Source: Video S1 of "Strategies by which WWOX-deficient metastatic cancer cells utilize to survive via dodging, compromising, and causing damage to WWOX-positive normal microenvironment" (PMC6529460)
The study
The authors ask how the presence or absence of the tumor suppressor protein WWOX affects the way cells migrate and behave towards other cells, using cultured cells filmed by time-lapse microscopy, along with tumor experiments in mice.

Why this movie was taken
It is part of the basic co-culture comparison, in the low-density version (Video S2 is the high-density one). Mouse embryonic fibroblasts (MEF) were seeded in equal numbers in the two reservoirs of an ibidi culture-insert: Wwox -/- knockout cells on the left, Wwox +/+ wild-type cells on the right, as labelled in the frames. The insert was removed to leave a cell-free gap of about 500 µm between the two populations. The medium for this co-culture contained 2% serum to limit cell division. The image is greyscale transmitted light; no fluorescent marker is visible or labelled. No clock or scale bar is printed; such assays were generally imaged for 24 to 48 h, but the frame interval of this file is not stated.

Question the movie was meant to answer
How do the cells of each genotype move after the insert is removed, and what do they do if they come near cells of the other genotype?

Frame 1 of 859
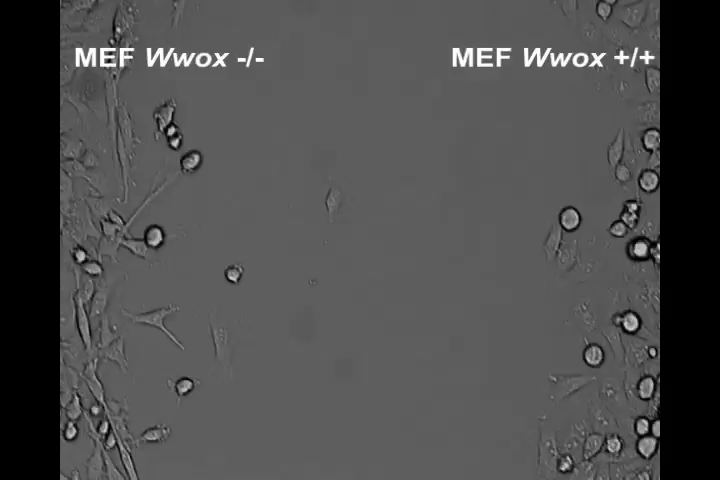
Two populations of mouse embryonic fibroblasts face each other across a newly opened gap, Wwox knockout cells on one side and wild-type cells on the other. Fibroblasts crawl by pushing out an actin-driven lamellipodium, gripping the substrate through integrin adhesions and pulling the rear forward with myosin. Free space favours protrusion into the gap, whereas contact normally makes a fibroblast stop or turn away (contact inhibition of locomotion). WWOX is a WW-domain adaptor protein and tumor suppressor. The experiment asks whether losing it changes how these cells advance, and how each genotype responds when it nears the other.

The populations have not met. Many knockout cells are spindle-shaped and loosely overlapping, and several already sit singly ahead of their margin, one of them trailing a long, thin process. Many wild-type cells are so flat and well spread that they barely refract light. A lone spindle cell lies mid-gap, its origin uncertain. Rounded, refractile cells occur on both sides, most conspicuously among the wild type. They could be weakly attached, dividing or dying; one with a central bar may be in metaphase, and granular, lobed ones are probably dying. A still frame cannot show direction or speed, so these shape differences do not yet establish different motility.

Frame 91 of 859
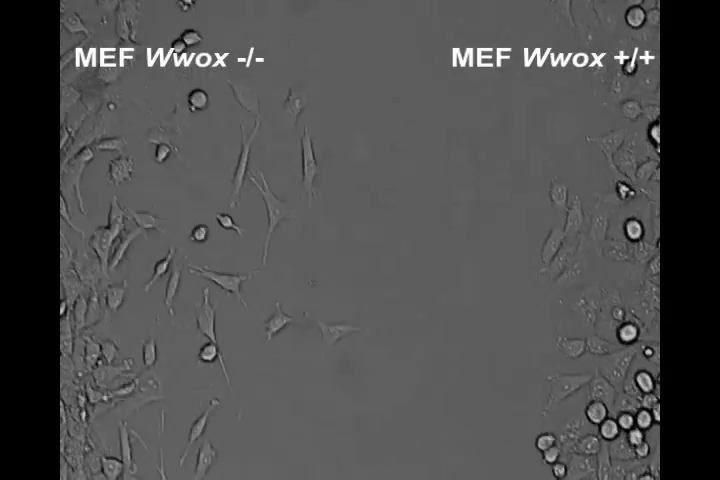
The knockout cells are invading the gap as individuals, while the wild-type margin barely advances. Knockout fibroblasts repeatedly stretch, retract and reorient, so many now lie scattered well ahead of their original edge. Their paths wander, and several lie parallel to the margin rather than pointing across it. The lone mid-gap cell shows this best: it crawled about a third of the gap's width along the gap, yet ended no closer to the wild type. This probably reflects rapid adhesion turnover with weak cell-cell cohesion, though neither is visible here. One rounded knockout cell ahead of the margin spread early into a crawling shape, so rounding there did not always mean death.

Wild-type cells stay flat and close to their neighbours. The suspected metaphase cell held its central bar, then split in two; its daughters flattened side by side. A rounded neighbour farther along the margin also divided, and so did one at the lower edge, so low serum has not stopped proliferation, yet division has hardly moved this edge. The populations have not touched, so the difference in motility precedes contact, although diffusible signals remain possible.

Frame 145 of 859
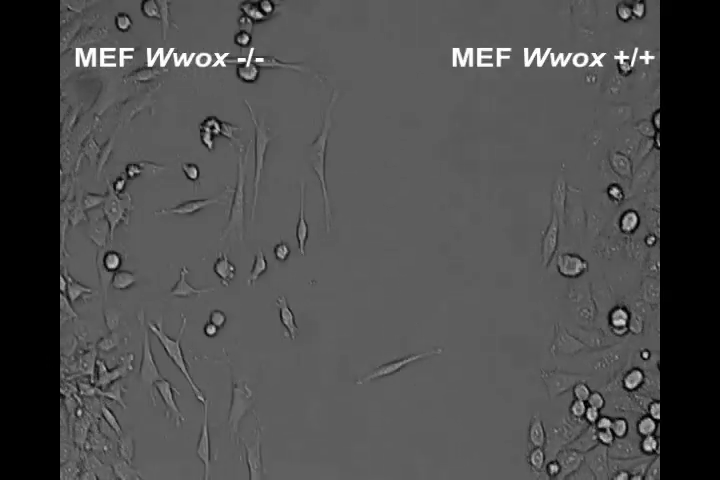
The knockout population is still sending out scouts rather than a sheet. Its leading fibroblast, now alone near mid-gap, contracted into a compact body close to where its forward tip had been, spread in several directions, then settled into a long spindle with one end pointing obliquely toward the wild-type side. It stayed a single cell throughout, so this rounding was not a division. Probably its rear adhesions released under myosin tension before new protrusions competed for polarity. Most followers stretch, round up and turn without much net advance, and the longest still lie along the margin, so high motility here does not mean directed migration.

The wild-type margin barely moves, but its cells keep cycling: two rounded cells in the cluster gave rise to four smaller ones. Nearby, a flat edge cell drew itself in and became spherical, then turned oval and lobed, probably entering mitosis, though its division is not yet clear. The genotypes remain apart, so the scout's orientation cannot yet be called attraction.

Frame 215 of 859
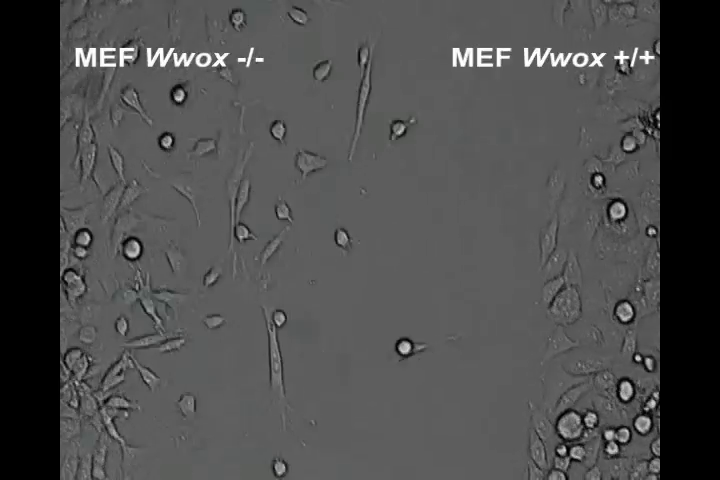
The knockout population is advancing deeper by repeated cycles of stretching, release and compaction. Several small, compact cells and a long spindle now occupy territory beyond the earlier upper leaders, while another knockout spindle lies parallel to its margin and drifts only slightly. Such loose spreading fits fast, weakly directed motility with little cell-cell cohesion.

The mid-gap scout shifted little for most of the interval, then extended farther toward the wild-type side. A rounded follower meanwhile crawled up to its rear tip. A round cell then lay against the scout while the scout's rear let go and its body shortened, with its forward process still anchored. Their place is now taken by a rounded body with a short process and a faint trace ahead of it. This is therefore probably a collision between two invading cells, and the follower's arrival may have helped to release the scout's rear adhesions.

The wild-type edge stays almost fixed. Its lobed cell did divide, and both daughters flattened in place. A very large round cell nearby has persisted without visibly splitting, perhaps delayed in mitosis or swollen. The genotypes still have not met.

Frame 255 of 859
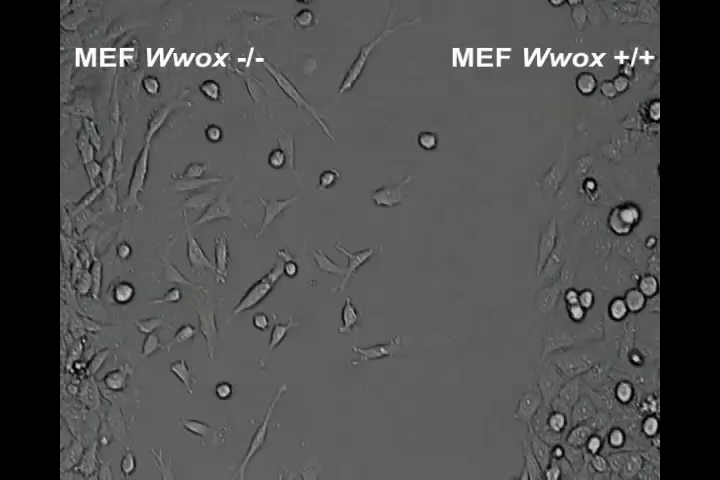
The two cells that collided in mid-gap have separated again. They overlapped as one bright mass, drifted back together toward the knockout side, then resolved into two cells that spread and crawled apart. Two cells went in and two came out, so no division is needed to explain this, although the overlap would hide one. The encounter cost the scout ground, as expected if contact between invaders collapses and redirects their protrusions. Several other knockout cells have moved up around them. A large knockout spindle keeps collapsing and re-extending, mostly along its margin, then oblique to it, so its shape changes exceed its net travel. The uppermost leader alternates between spindle, sphere and flat form without visibly dividing, probably through repeated loss and rebuilding of adhesions.

The wild-type edge still holds its position while its cells cycle. The very large round cell gave way early to a cluster of smaller bodies. Another flat, unusually large edge cell rounded up, stayed round for a long time, then yielded about three bodies. This suggests multipolar division of polyploid cells, common in cultured fibroblasts, though overlapping neighbours make the counts uncertain. The genotypes remain apart.

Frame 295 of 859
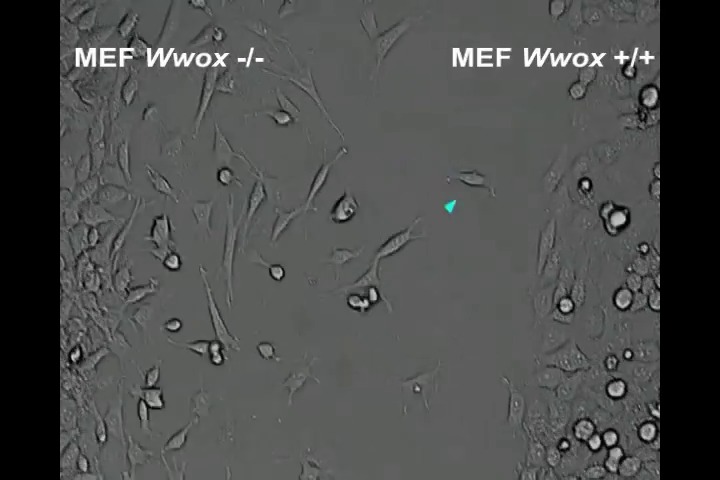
The knockout leader is resuming its search of the gap and has come closer to wild-type territory than before. It stayed spherical early in the interval, then respread without dividing. Next it became a spindle trailing a fine process, and moved forward as it shortened. It then slid along the gap and stretched out again, with one end toward the wild-type cells, and the authors' arrowhead tracks it. Probably the trailing adhesions release under myosin tension, so the rear catches up in a jump. A star-shaped knockout cell lower down also advanced, mostly by sidling. Other knockout cells divided, including one near the front that rounded up for a long time and now forms two bright bodies.

The wild-type edge holds still overall although its clusters keep dividing; only one flat cell at its lower end is edging slightly ahead of its neighbours. Products of the roughly three-way division are flattening, so at least some survived. Farther back, a flat cell drew itself in beneath a cell that had long been round, and the pair looked like one large sphere with a bright inclusion. The lower cell has now become lobed, which fits the start of division better than death. Clear space still separates the genotypes, so the leader's turn along the gap was not a contact response.

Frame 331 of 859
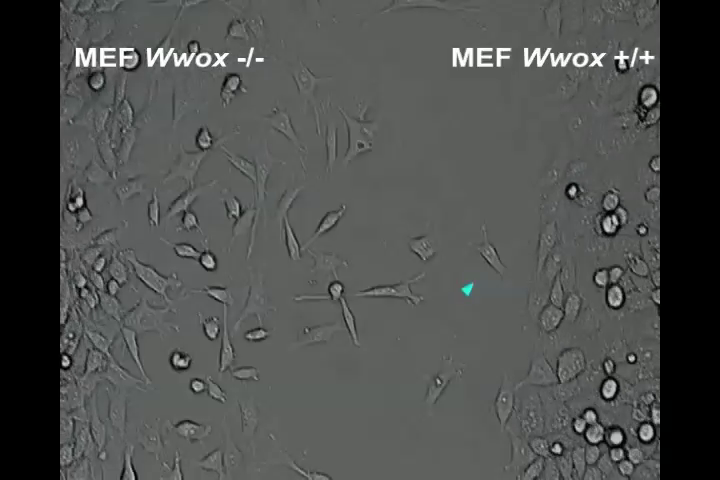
The leading knockout cell has now made its first close approach to the wild-type edge, then moved away. It narrowed into a spindle and travelled along the gap while drifting toward the wild-type side. A fine process then reached, or almost reached, a long wild-type edge cell, and by the end the cell had withdrawn toward mid-gap and turned. This fits contact repulsion, in which local Rac loss and Rho-driven contraction collapse the contacting end. But the process may only have been a retracting tail, and this cell also turned in open space, so one encounter cannot establish recognition. The wild-type neighbour barely responded.

Behind it, a knockout follower stretched a long process forward, then compacted slightly farther ahead. The two bright bodies near the front separated and spread, confirming division.

Wild-type cells still proliferate in place: one rounded cell showed a central bar, probably its metaphase plate, then split. A flat edge cell is rounding up, perhaps for mitosis.

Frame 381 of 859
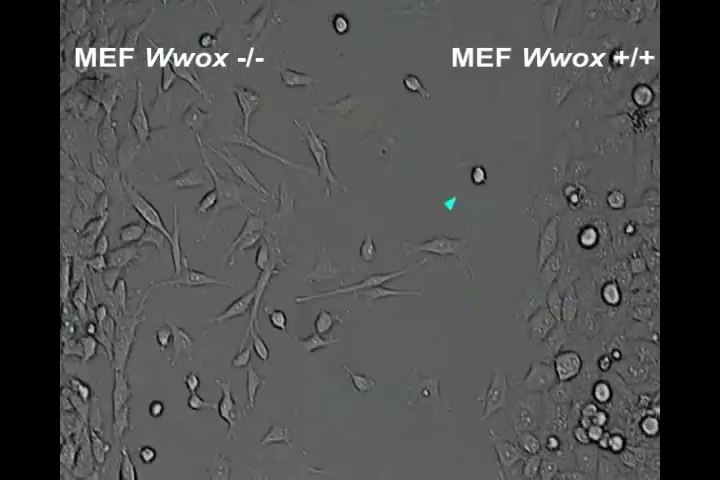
The leading knockout cell probed toward the wild-type edge again, then pulled back without clear contact. It stretched into a long spindle whose fine process stopped short of the edge cells, then shortened into a sphere near its rear end, back toward mid-gap. A knockout follower was now beside it. The leader flattened there, then rounded up again farther along the gap, with no division seen. Probably the front adhesions failed while the rear held, so myosin tension recoiled the cell body. The second retreat supports avoidance, possibly through a very thin contact or a diffusible cue. But contact with its own follower may have redirected it, and this cell rounds up in open space too.

Other knockout cells stretch long, crossing processes behind it, while the star-shaped scout stays flat and gains no ground.

In the wild-type population, several clustered rounded cells flattened in place, and one swollen edge cell spread without visibly dividing, so its rounding was probably not mitotic. Two flat cells at the lower edge, daughters of an early division there, have crept ahead of their neighbours, one by roughly 40 µm since it flattened. The wild-type margin is therefore loosening slightly there, but far more slowly than the knockout side.

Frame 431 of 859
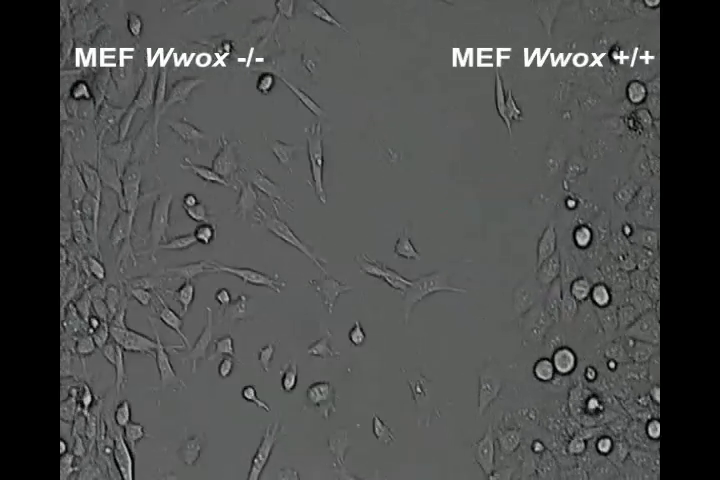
The leading knockout cell has resumed crawling along the gap, and a second knockout scout has joined it. The leader left its spherical state, trailed a short process and stretched into a spindle nearly parallel to the wild-type edge. The other scout spread and stretched, then compacted and moved over until the two lay side by side. They converged from separate places, so this pair is not a division. Knockout cells evidently tolerate contact with each other, at least briefly; clear space still separates them from the wild-type edge.

Lower down, another knockout leader extended a thin process toward the wild-type cells, then shortened it without touching. That adds a third near approach, but exploratory protrusions also retract in open space.

The wild-type margin stays put, apart from the two flat lower cells now lying ahead of it. A swollen edge cell rounded fully, then its flat neighbour did too. Farther along, another flat cell rounded beside a cell that has apparently been round since the first frame, and shows a central bar, probably its metaphase plate. These are neighbours rounding one after another, not fresh daughters. In a nearby cluster most cells flattened, while another cell that had been round from the start condensed into an irregular bright remnant, probably dead.

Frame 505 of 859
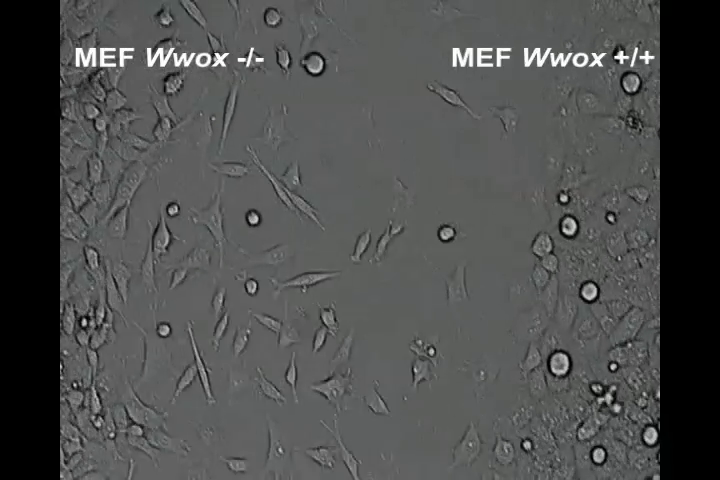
The knockout population is now filling the gap by a burst of divisions as well as by crawling. Several scattered cells round up, become paired bodies and respread as separate spindles, including at least one near mid-gap, whose two products now lie side by side. A large round cell at the knockout margin also elongated into a bright bar and split. Each division briefly halts crawling, yet probably seeds fresh invaders ahead of the margin.

The leader and its companion stayed together while one rounded and respread, then stretched and parted. One now lies back toward mid-gap; the other is flat, nearer the wild-type edge. Their contact was temporary, and neither visibly touched a wild-type cell.

The wild-type edge holds. In both rounded pairs the newly rounded cell divided early in the interval, the barred one included, so that bar was a metaphase plate; the daughters flattened in place. Their partners stayed round. Normal divisions here pass from rounding to splitting within a few images, so a cell that stays round much longer is delayed in mitosis, swollen or poorly attached. Higher up, an edge cell also split, and its neighbour is now drawing in. The bright remnant farther back broke into small beads, probably apoptotic.

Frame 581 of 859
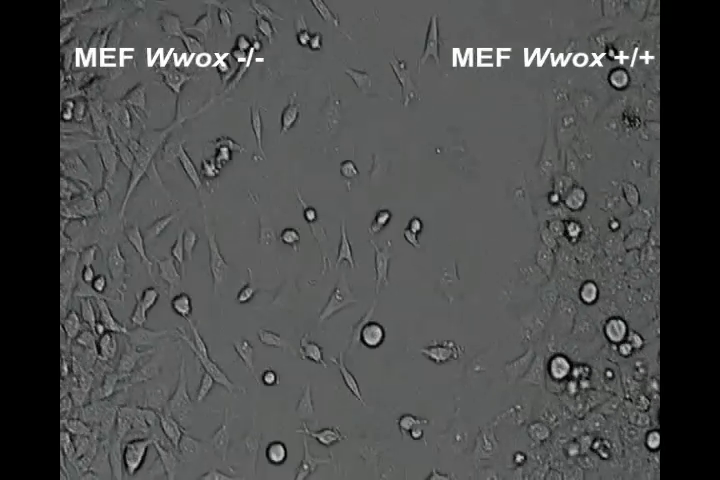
A knockout cell has now made the clearest contact with a wild-type cell so far, then recoiled. In the lower gap a branched cell, probably knockout, reached a flat cell lying ahead of the wild-type margin and appeared to keep a thin process against it while stretching into a spindle. It then collapsed into a compact body about 50 µm back toward its own side. The flat cell hardly moved, and it can be followed back to a division at the lower wild-type edge, so it is very probably wild type. This sequence fits contact repulsion, although knockout cells also recoil in open space. Another knockout cell then extended protrusions toward the same flat cell without clear contact, and became compact and blebbed on that side, as expected from Rho-driven contraction after adhesion loss. A spindle that had stretched alongside the upper edge also drew back.

Knockout cells keep dividing; a large upper one gave several bodies, probably by multipolar mitosis.

The wild-type edge holds. The upper edge cell that was drawing in split, and its daughters flattened. Its neighbour, round since early in the movie, shrank to a lobed remnant, probably dying. Farther back, one newly rounded cell shows a central bar, probably a metaphase plate, beside a neighbour that has apparently just divided.

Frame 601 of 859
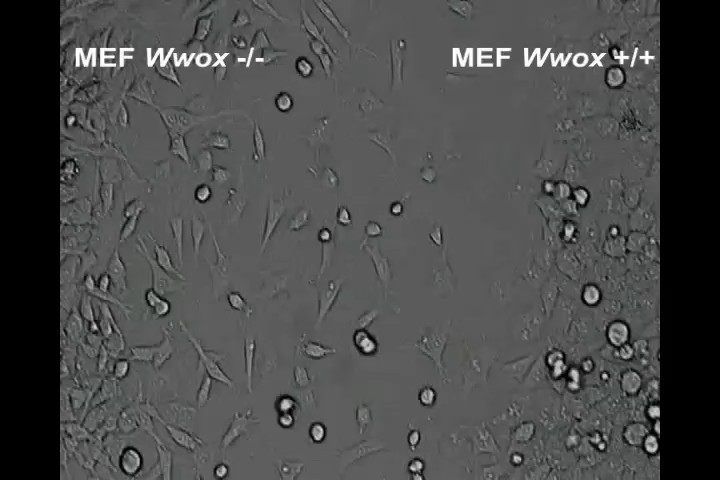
The knockout population is still adding cells inside the gap through division. The large sphere at mid-gap stayed round, then split into two bodies that remain pressed together, as daughters do before they rebuild adhesions. Another large sphere near the front gave two or three bodies. Products of the earlier, probably multipolar division now appear flattened, so at least some have survived so far.

The blebbing knockout cell facing the wild-type edge respread almost in place, without dividing and with clear space still ahead of it. Its blebbing was therefore reversible contraction, not death, and this encounter did not drive a lasting retreat. Above it, a scout compacted, stretched back toward its own population, then became a small spindle slightly nearer the wild type. These reversals fit unstable adhesion and weak polarity as well as avoidance.

The wild-type margin holds while its cells cycle and die. A large edge sphere, round for many times longer than its dividing neighbours, broke abruptly into irregular bright bodies. Fragmentation after a prolonged mitotic arrest is more likely than division; other arrested cells either die in mitosis or slip out of it (PMC3006339). A second, newly rounded sphere resolved into two or three bodies, probably by division.

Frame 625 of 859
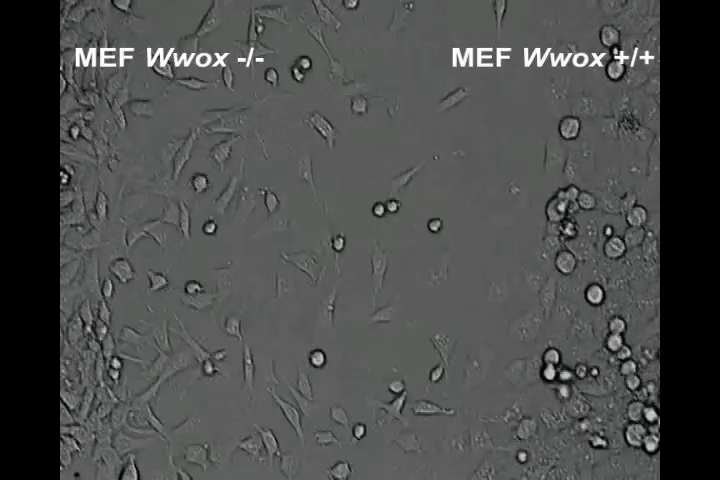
The wild-type population is in a burst of mitosis, yet its margin still does not advance. One large sphere elongated, then cleaved into two; soon afterward a nearby round cell did the same. A flat edge cell drew in gradually to a sphere, while another large round cell appeared farther along the margin, both probably preparing to divide. In contrast, a neighbour that has apparently been round since the first frame stayed intact, which fits poor attachment better than mitotic delay, and a ragged edge remnant continues to look apoptotic.

Knockout cells return to crawling sooner after division: products of two lower groups separated and largely respread. An upper sphere also split late. The tight mid-gap pair soon gave way to a sphere of about half the parent's volume, so it is probably one daughter, its sister having respread.

The previously blebbing cell rebuilt protrusions and a nearby knockout spindle now points toward the wild type, but clear space remains. Two compact scouts seem to have converged rather than arisen as sisters, consistent with tolerance among knockout cells.

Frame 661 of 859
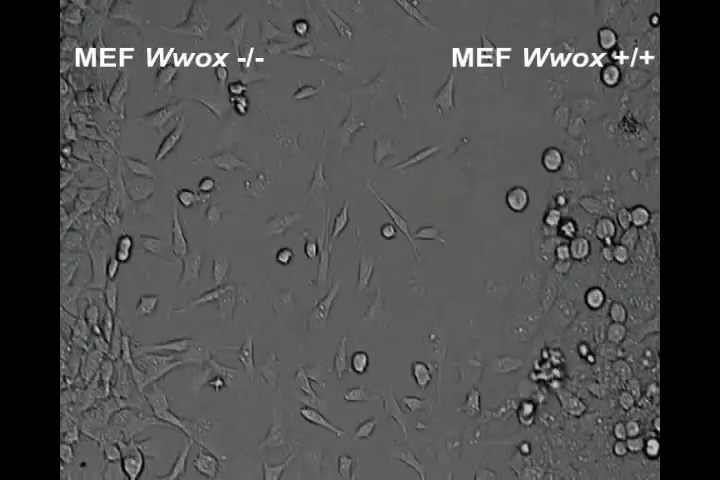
The wild-type population is dividing and dying at its edge, so turnover yields little advance. One edge cell's central bar persisted, then the cell split in two, confirming it as a metaphase plate. A sphere higher up also split, and its daughters flattened in place. Two flat cells rounded quickly, probably for mitosis, including one just ahead of the margin. The low cluster of bodies broke into a persistent mass of bright beads, so this group probably died by apoptosis. The long-rounded cell still has not divided.

One low knockout scout now weakens the avoidance reading. It stretched toward the wild type, then rounded near its former front tip, edged forward and respread there, closer to a flat cell ahead of the wild-type edge. Probably its front adhesions held while its rear released, the reverse of the earlier recoils. Clear space remains.

Other knockout cells divided and respread inside the gap. A large upper one ended as several lobed bodies, either multipolar division or fragmentation.

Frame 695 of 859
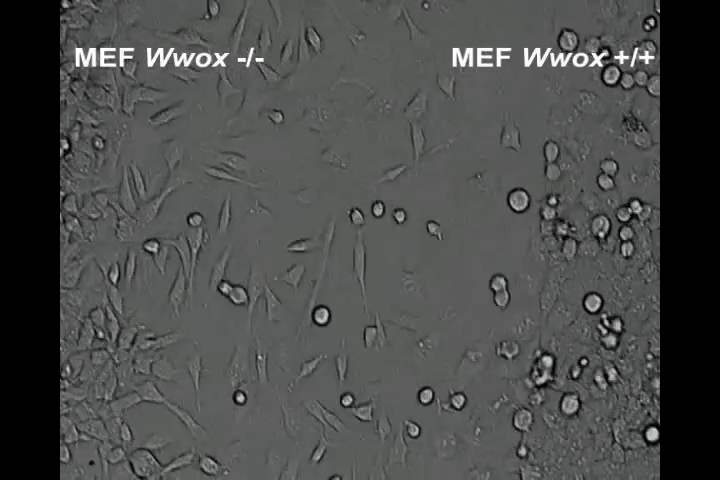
The wild-type population keeps cycling and dying at its margin, still without a collective advance. One cell lay ahead of the edge, so flat that it was nearly invisible. It drew into an oval, became a sphere, then elongated and is now pinched in two, so its rounding was mitotic. It had drifted slowly off the margin as a flat cell, so it is very probably wild type. Of two earlier spheres, one split and the other remains round. Farther back, a barred cell gave two parallel bodies, consistent with a metaphase plate separating. A smooth rounded pair, the daughters of a recent division, became ragged, then bright and lobed, so both sisters are probably apoptotic. The long-rounded neighbour still has not divided.

Four knockout cells near mid-gap have become compact and closely spaced. They came from separate positions, one by collapse of a long spindle, so this looks like convergence rather than division. Their foremost scout edged forward, then returned. A spindle, probably knockout, approached the upper wild-type edge and spread without visible contact. Behind them, the upper lobed group dispersed, favouring multipolar division over fragmentation.

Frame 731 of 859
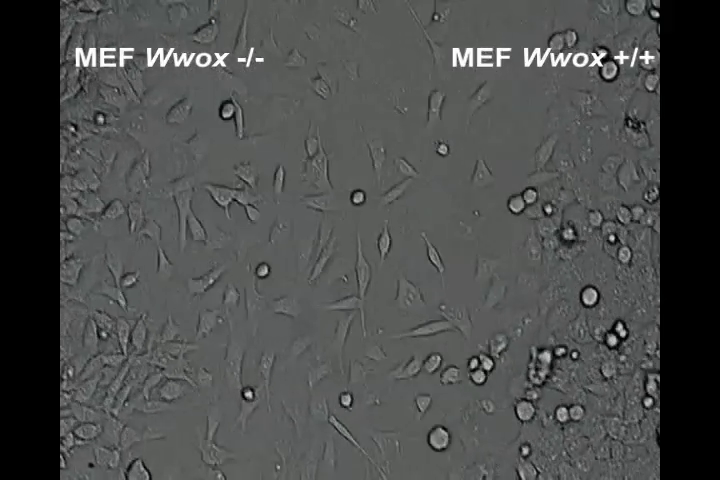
The lower knockout front is again pressing close to wild-type cells, now with several cells at once. A broad, branched knockout cell reached toward the wild-type side, then drew itself up into a large spindle nearer the edge, consistent with front adhesions holding while the rear releases. Several smaller knockout scouts crept up beside the flat cell ahead of the wild-type margin, the same one whose lineage leads back to that margin. It rounded quickly, stayed spherical briefly and has yielded at least three bodies, probably by multipolar mitosis. A compact scout now lies almost against them without retreating so far, which weakens strict avoidance, though contact is unresolved.

The compact mid-gap group dispersed, and the foremost scout rounded, then became a spindle with little net advance. A large knockout sphere behind them divided and respread.

At the wild-type edge, three more spheres split. The pinched cell's daughters flattened in place until almost invisible, while the long-rounded cell remains undivided.

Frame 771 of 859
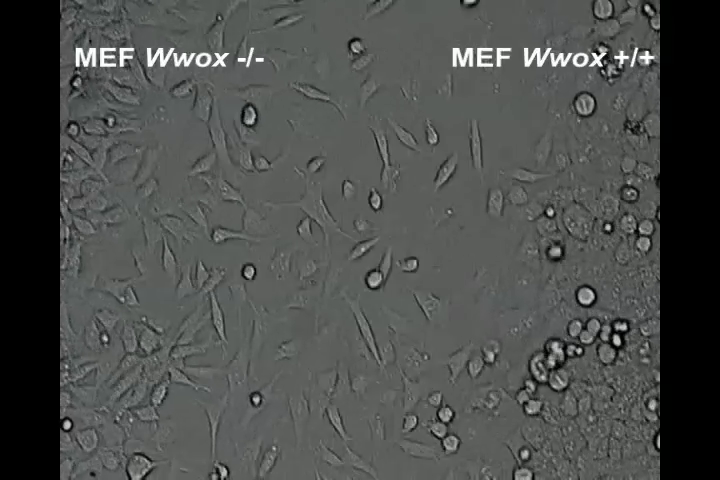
The lower knockout front has lost its forward position. Its large spindle shortened early, recoiled away from the wild-type edge into a compact body, and drew back toward the other knockout cells near mid-gap. A smaller scout pressed against the daughters ahead of the wild-type margin, then compacted and apparently drew back while they loosened and spread. Because those daughters descend from a wild-type edge cell, this fits contact-triggered contraction between the genotypes, but their own respreading could have pushed the scout aside. A large sphere below split into two. It had been a flat cell that apparently also came off the lower wild-type edge.

The wild-type edge remains almost fixed while its cells cycle. Two adjacent flat cells rounded together and then split into a tight cluster. Two other rounded cells now show central bars, probably metaphase plates, one of them against the dying bead mass. An earlier pair of daughters flattened with only a slight shift into the gap. The long-rounded cell is still undivided and has been round from the start, which favours poor attachment over a mitotic arrest.

